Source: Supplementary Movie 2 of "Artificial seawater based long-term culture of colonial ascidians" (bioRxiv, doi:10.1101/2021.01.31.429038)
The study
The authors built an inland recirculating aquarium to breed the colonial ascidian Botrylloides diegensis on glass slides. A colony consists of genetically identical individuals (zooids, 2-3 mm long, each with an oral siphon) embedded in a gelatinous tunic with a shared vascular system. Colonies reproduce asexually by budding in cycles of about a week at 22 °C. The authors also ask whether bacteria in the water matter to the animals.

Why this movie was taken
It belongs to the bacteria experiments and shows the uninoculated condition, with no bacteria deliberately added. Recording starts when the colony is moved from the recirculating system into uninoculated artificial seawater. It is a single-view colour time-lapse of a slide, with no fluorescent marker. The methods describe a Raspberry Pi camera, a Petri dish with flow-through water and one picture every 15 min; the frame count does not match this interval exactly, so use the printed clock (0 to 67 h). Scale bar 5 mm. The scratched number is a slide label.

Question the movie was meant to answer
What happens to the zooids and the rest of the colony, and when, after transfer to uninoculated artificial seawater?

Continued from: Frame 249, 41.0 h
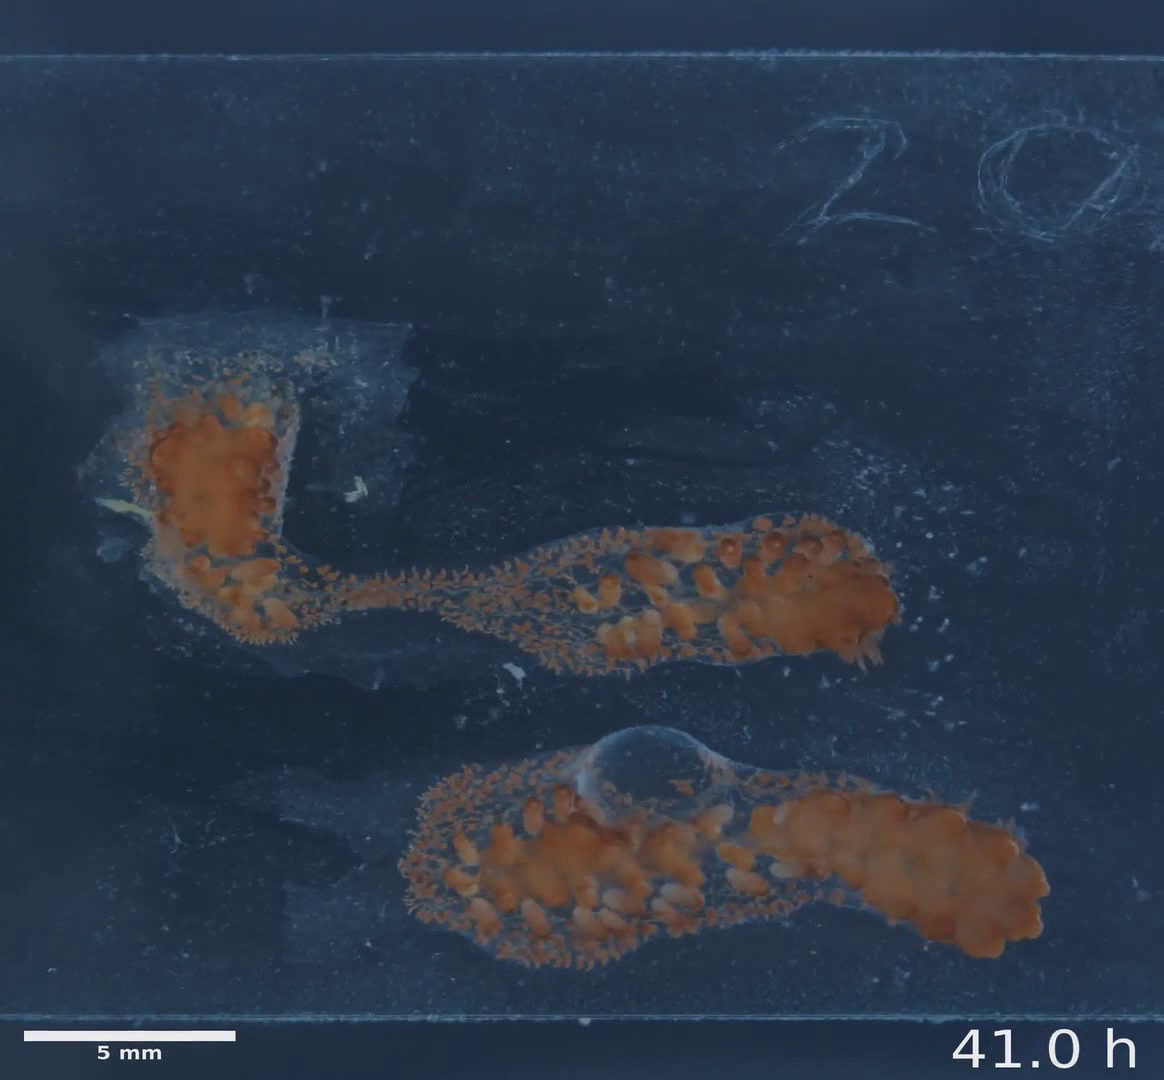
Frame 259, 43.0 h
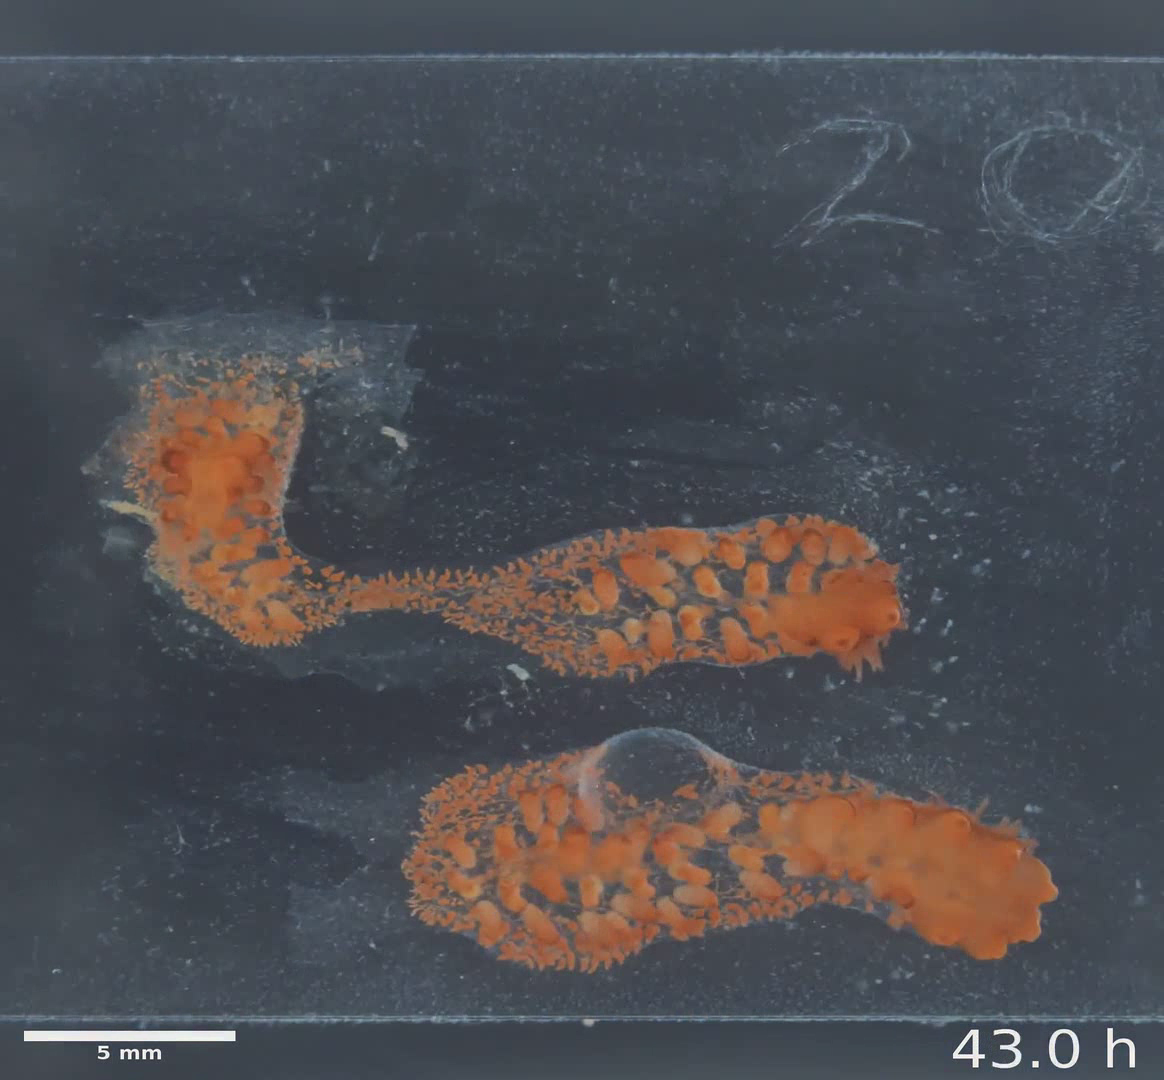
The adult zooids keep regressing toward the midline of each group, and the takeover-like change now reaches the part of the lower group that had lagged. In the middle group, the adult mass recedes by roughly 0.7-1 mm toward the rounded end, leaving plump ovals in rows on either side of a vessel-filled midline. The lower group's near half narrows to a central band flanked by ovals, and in the curved group more bodies separate from the central mass. This paired layout resembles the original zooid rows and strengthens the case for buds already in place, though their growth isn't measurable.

The lower group's far half loosens beside the waist, where ovals separate from about 42 h, while its tip stays compact. Regression probably spreads along this group.

At the middle group's rounded end, two openings with raised rims and dark lumens stay in the same places from 41.5 to 43 h. They are most likely oral siphons of the last adults there, which hold their form while their neighbours shrink; whether they still pump cannot be seen. The ovals show no clear open siphons. Ampullae stay filled around them, including the fringe at the rounded end, so the shared vessels persist as the adults shrink.

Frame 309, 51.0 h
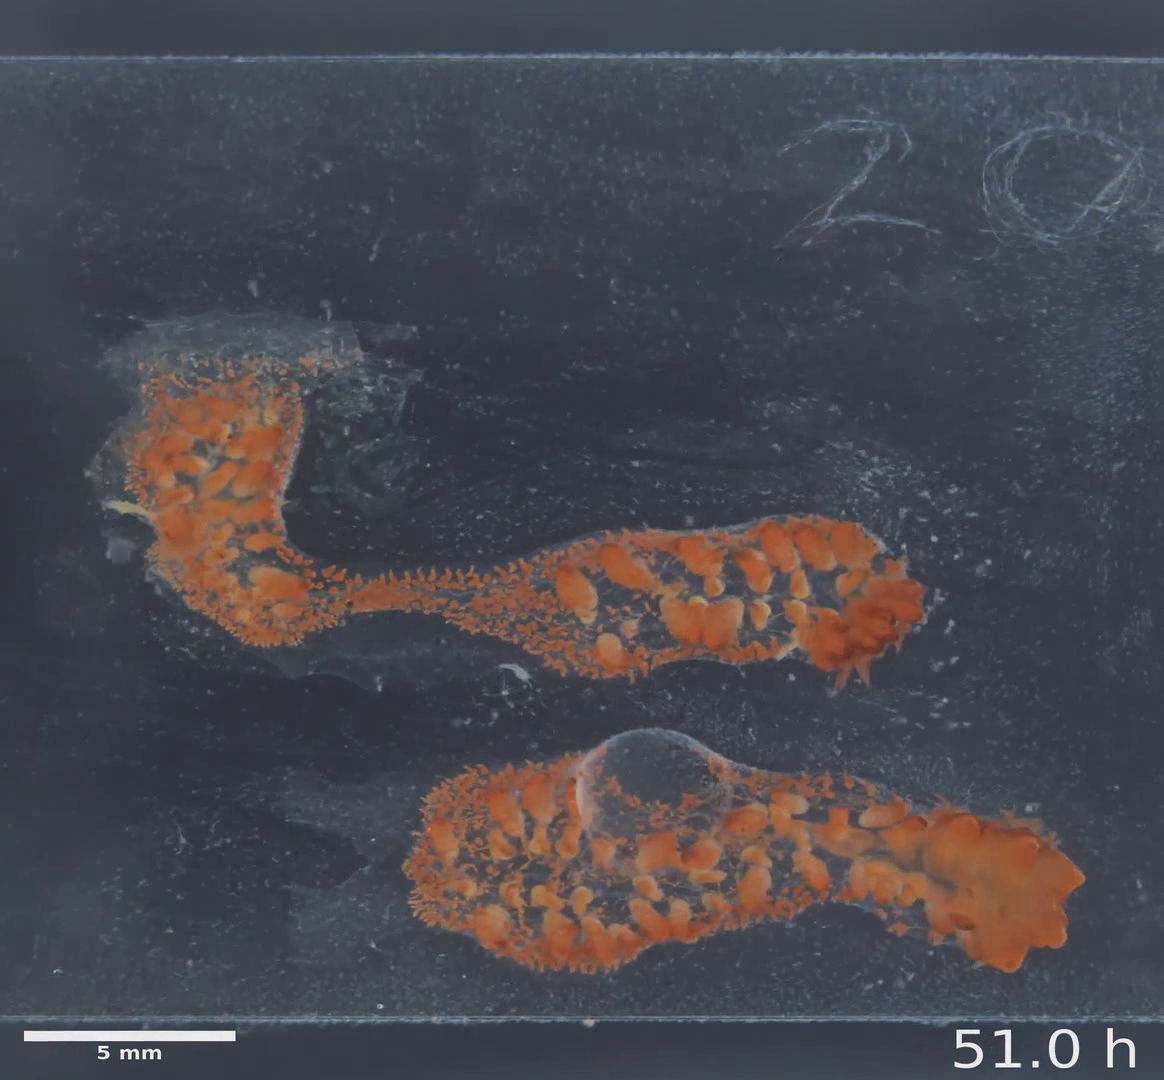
The colony's central adult tissue keeps breaking up, and the takeover-like regression spreads along every group. The curved group's central mass and the central band in the lower group's near half separate into scattered bodies mainly by 47 h. In the lower group's far half, bodies then split off progressively, confining the compact mass to roughly the last 4 mm, while its tip advances about 0.6 mm.

At the middle group's rounded end, the last adults give way to bodies lying beneath them. Their two rimmed siphons persist to about 47-48 h, then shrink and are lost by 49-50 h as the tissue around them draws inward. Meanwhile a row of rounded bodies comes into view along the outer edge and gives the end a knobbly outline. This row is probably young zooids uncovered by their dying parents, and the end edges outward by about 0.5 mm.

The ovals now diverge. One near the middle group's bridge end enlarges and shifts toward the bridge, and others come together into a cluster, whereas several inner bodies become small and pale on thin strands. Treating the ovals mainly as buds was therefore too simple: the plump outer ones are probably growing buds, the shrinking inner ones resorbing zooids or failing buds.

No oval shows a clear siphon, so feeding has no visible replacement yet. Ampullae and bridge persist, leaving a route for salvaged material.

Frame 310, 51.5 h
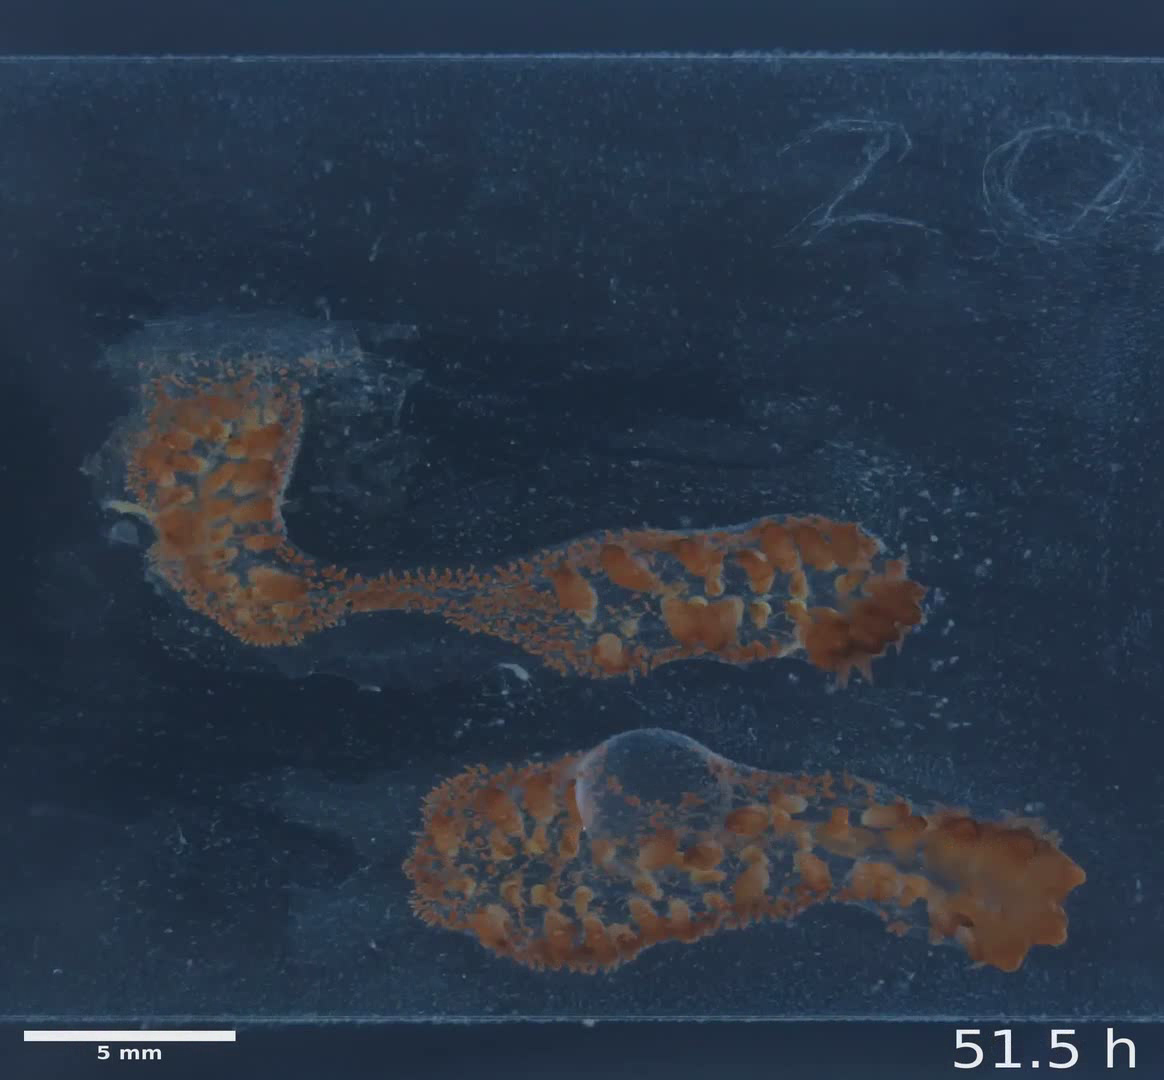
The colony shows no clear change over this half hour, as expected if the adult zooids are being resorbed over many hours rather than bursting or collapsing abruptly. The lower group's tip advanced only about 0.6 mm in the previous eight hours, so half an hour of similar movement would be barely measurable, and this stillness does not show that regression has stopped.

The row of rounded, probably young bodies at the middle group's rounded end, its clustered plump ovals and the lower group's compact tip all keep their outlines. The small inner bodies stay paler than the plump ovals despite the dimmer light, and several remain tied to thin strands. Their paleness is therefore probably real, perhaps reflecting less blood or pigment, and fits resorbing zooids or failing buds without telling them apart.

Ampullae, bridge and clear tunic dome persist. The darker tissue follows the lighting and is not evidence of further death, and no new feeding siphon can be identified.

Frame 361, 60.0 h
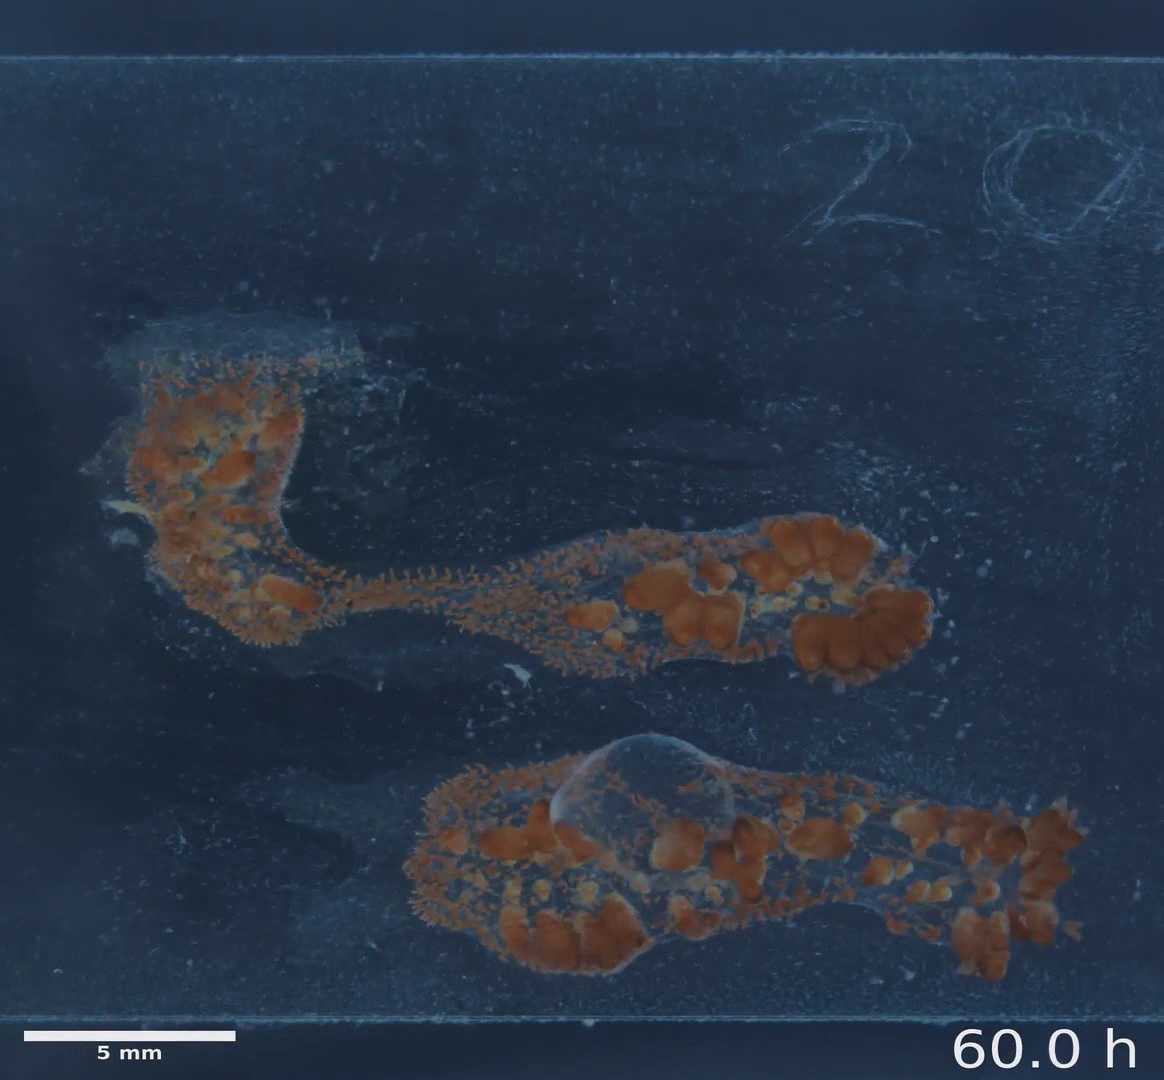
The colony now looks like one in takeover: some bodies swell into plump, smooth zooids while others shrink to pale remnants. At the middle group's rounded end, the knobbly row smooths by about 53-55 h into a fan of full, side-by-side bodies that then hold their place. Their shared outline and continued filling support young zooids rather than regressing adults.

Other bodies in that group enlarge and draw together into clusters, and a similar row forms along the lower group's near margin. Between them, small pale bodies gather along the midline, probably old zooids being cleared while salvaged material passes through shared blood. Swelling with blood or seawater could explain part of the enlargement.

The lower group's compact tip stays intact until 54 h. Its central tissue then fades and separate bodies emerge around the edge by 58.5-60 h, so adult regression arrives there last. The curved group forms few plump bodies. Ampullae and bridge persist, but no clear open siphons confirm a feeding new generation.

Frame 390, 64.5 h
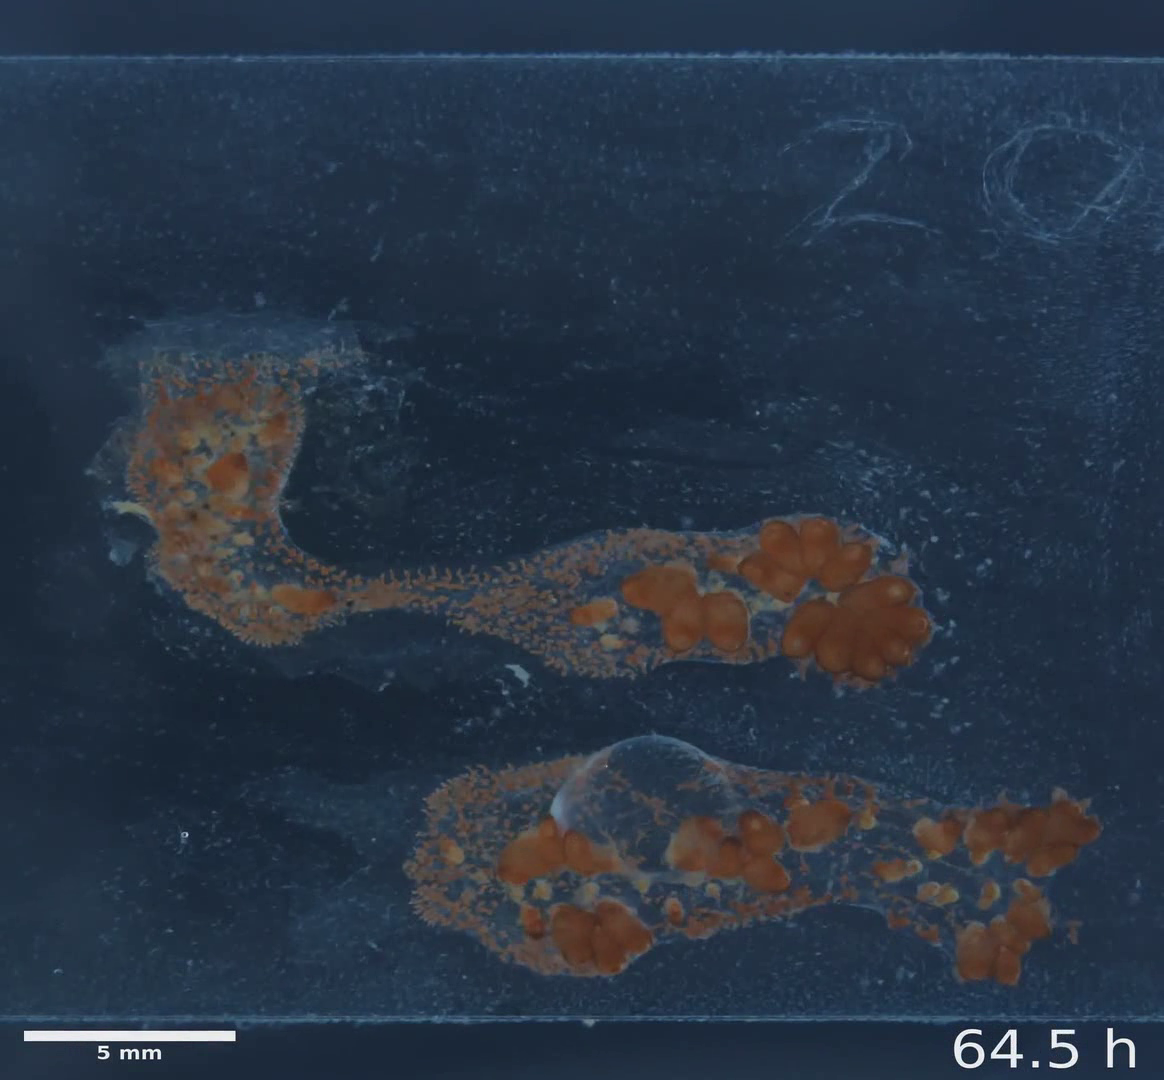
The plump young zooids now organise into compact clusters, as botryllids do late in takeover when a new generation groups around shared outflow openings. At the middle group's rounded end, the crescent of zooids, which had kept its shape for several hours, fills its hollow side, mainly between 62 and 64 h, and becomes a flower-like rosette. Smooth, fuller outlines suggest inflation with water or blood as well as movement.

Small pale spots show at the tips of several zooids there from about 61-62 h, and later beside the clear dome. They may be siphons forming or about to open, but no dark lumens confirm feeding.

The pale midline bodies between the middle group's clusters largely disappear, probably through clearance of old zooids, although the swelling neighbours cover some. Similar remnants persist in the lower group, so clearance looks uneven. There, one near-margin row gathers into a tight cluster, while the far end separates into two clusters and its tip advances about 0.4 mm. The curved group still has few plump zooids, despite its persistent vascular bridge.

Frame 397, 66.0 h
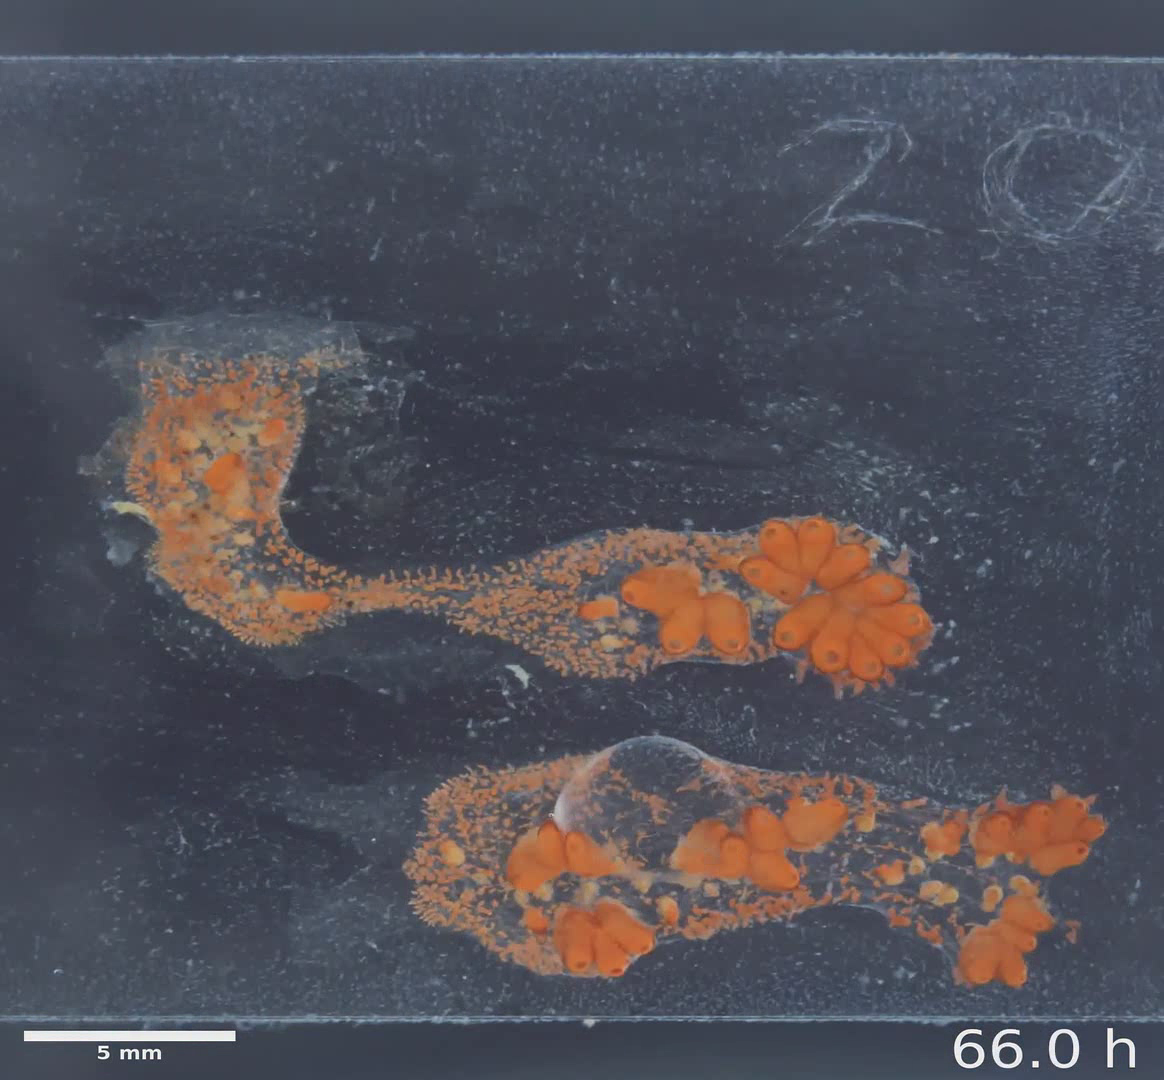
The new generation of zooids opens its oral siphons, the clearest sign so far that takeover is yielding functional animals and not just shrinking old ones. In the middle group's rosette, the spots at the zooids' outer tips become dark, rimmed openings, faint at about 65.0 h and distinct by 65.5-66 h. Brightening light helps reveal them, but their consistent place at each outer tip fits siphons better than shadows. I can now read the pale spots at 64.5 h as siphons about to open.

The rosette and the adjoining arc also resolve into smooth, teardrop-shaped zooids whose narrow ends converge, probably on a shared cloacal space. Inflation with seawater as the siphons open could sharpen these outlines. Feeding is now possible, but flow cannot be seen.

Maturation is uneven but not confined to the middle group. In the lower group, the near-margin cluster shows two dark openings from 65.0 h, and by 66 h rimmed openings also mark outer zooids of both far clusters and some beside the dome. Many of its bodies still lack one, and pale remnants stay along its midline. The curved group still has few plump zooids, although the ampullae and bridge persist.

